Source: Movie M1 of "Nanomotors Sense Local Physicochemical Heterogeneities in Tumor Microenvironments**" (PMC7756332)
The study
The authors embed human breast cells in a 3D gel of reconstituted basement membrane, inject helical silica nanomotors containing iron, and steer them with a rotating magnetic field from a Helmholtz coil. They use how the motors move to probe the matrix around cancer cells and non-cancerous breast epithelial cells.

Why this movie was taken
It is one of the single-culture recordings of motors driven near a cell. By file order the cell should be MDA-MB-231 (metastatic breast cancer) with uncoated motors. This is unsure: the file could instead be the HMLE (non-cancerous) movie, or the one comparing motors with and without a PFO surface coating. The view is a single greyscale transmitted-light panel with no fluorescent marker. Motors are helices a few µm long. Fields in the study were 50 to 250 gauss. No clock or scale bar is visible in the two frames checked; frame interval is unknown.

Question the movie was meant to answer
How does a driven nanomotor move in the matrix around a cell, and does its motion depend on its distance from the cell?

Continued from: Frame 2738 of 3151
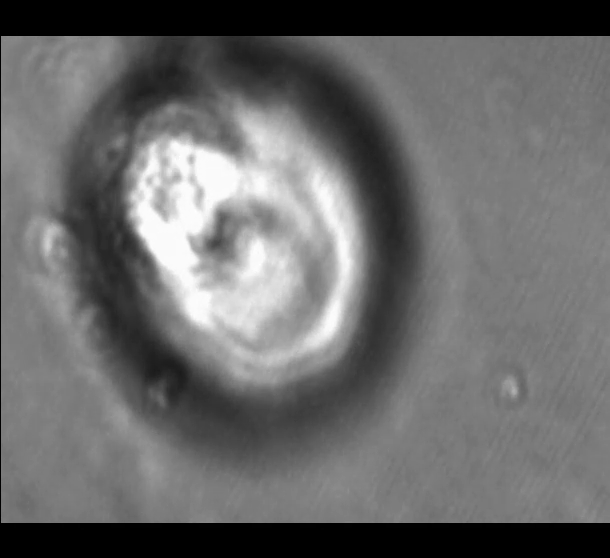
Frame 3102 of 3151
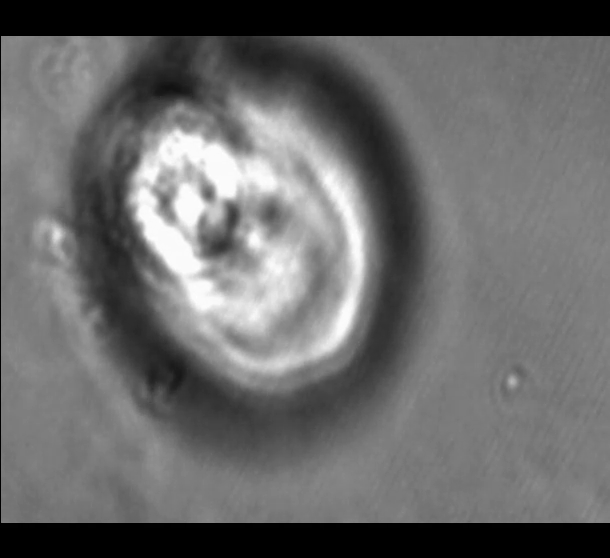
The motor moves off the granular lobe and back toward the cell margin beside the peaked pole, so the last standstill was not lasting capture. The dark, two-lobed bar travels about one and a half body lengths outward over roughly the first two thirds of the interval, blurring and darkening against the cell's shaded edge. It then hovers at the base of the pole, shifting from side to side by a fraction of its length. That could be a weak hold with the field still rocking it, obstruction by the peak, or steering.

The drive is probably on: a second small dark body, probably another motor, appears at the cell's flank, passes outside the paired particles and leaves the view. The margin-held particles and the fixed far-side speck make only a small shared shift, arguing against bulk flow.

Inside the cell, the dark crescent splits early into its familiar patches, and the patch beside the lobe slowly darkens around a paler centre while the far-side speck sharpens, which slow focal drift probably explains. Wider gaps at the lobe's end partly reflect the motor leaving it, not granule movement. The cell shows no dent or contraction; viability stays open.

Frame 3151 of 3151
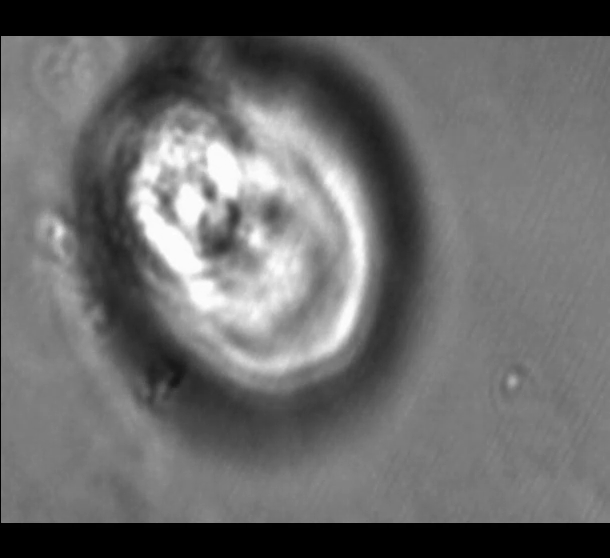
The motor ends the movie still mobile: after hovering beside the peaked pole it moves back over the cell, about one body length in a short burst at the very end. The dark body leaves the shaded margin, crosses the clearer band beneath it and reaches the end of the granular lobe, which seems to lose its glare there because the motor now overlies it. This is faster than most of its earlier travel, so either a weak hold at the pole was released or the steering changed. It probably passes above or below the cell, and entry cannot be inferred.

The margin-held particles and far-side speck keep their places, arguing against focus or bulk flow as the cause. The cell's dark patches and bright spot hold steady, so the slow darkening in the last note has stopped, which fits ended focal drift better than organelle movement.

Overall, the motor was slowed or held several times beside this non-cancerous cell but got free each time, with no consistent slowing with proximity. The cell never visibly responded, and its viability remains open.

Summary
A single rounded HMLE cell, non-cancerous human breast epithelium, sits in basement-membrane gel while a rotating field (50 gauss, 5 Hz on the title card) drives a helical motor around it. The motor closed on the cell from about two and a half body lengths (frames 281–463), reached its edge, and followed its contour toward the peaked pole (by 736–925), with brief pauses. It was held at the base of the peak from before 1107 to about 1260 while neighbouring specks, probably other motors, kept moving. It then broke free and crossed to the other flank (by 1548), left the surface (1779–1800), turned and came back largely along its own axis (by 2073). After a pause it moved in over the cell, probably above or below it, to the granular lobe (by 2451), shifted about there (to 2738), returned to the margin beside the peaked pole (by 2971) and hovered. In the last frames (3127–3151) it moved in over the lobe again. Other faint motors moved in much of the recording, including late on, so the drive was probably on for most of it. The cell showed no contraction or lasting dent; most changes in its interior followed focus, and some late marks on the lobe were the motor itself. Its viability remains unresolved.

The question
Largely answered for this one cell: the motor moves right up to a non-cancerous cell, travels beside and across it, leaves and returns, and is never permanently trapped, even at the weak end of the field range. Its pace was about 1.6 body lengths per 100 frames on approach (281–428) and the same along the cell edge (778–925), so proximity alone did not slow it. It was slower, roughly half to one length per 100 frames, along the far flank and over the cell. The best evidence for local resistance is the hold at the peak, ended by about 1260; a neighbouring motor was slow for part of that hold too, so changes in drive may contribute. This agrees with the authors' title card, which reports no adhesion near normal cells. In their companion recording of an MDA-MB-231 cancer cell at 200 gauss, titled as adhesion, the motor ends 1.2 µm from the cell surface by their label. These are single motors at different field strengths, with repeated refocusing, no scale bar and unknown playback rate here, so the cell types cannot be compared quantitatively.

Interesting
1. The motor often travelled sideways to its axis along the cell's contour (463, 925, 1548), then mainly along its axis by 2073. It may switch between rolling and screwing near a surface. Confidence: moderate for the motion, low for the cause, since steering is unrecorded. Test: log the field and image in 3D, using passive beads as cell substitutes.

2. Holding looked patchy and reversible for the motor: it was held and freed at the peak, shifted abruptly over the lobe (about 2593–2605) and left its hover in a burst (3127–3151). Another particle, possibly a motor, stayed on the opposite margin from about 960 to 3151, apart from a brief slide and return shortly before 1107. Local matrix or membrane chemistry may differ. Confidence: moderate for the bursts and the persistence, low for adhesion. Test: vary field strength to find the release torque, label laminin and surface glycans, then repeat after enzyme removal or with different motor coatings.

3. The cell had a clear side bulge (281, 778, 925) and crowded granules with little confirmed movement. It could be blebbing, stressed or inactive, which would change how its matrix is interpreted as normal. Confidence: moderate for the bulge, low for its meaning. Test: viability and membrane dyes with fixed-focus imaging, before and after driving motors.

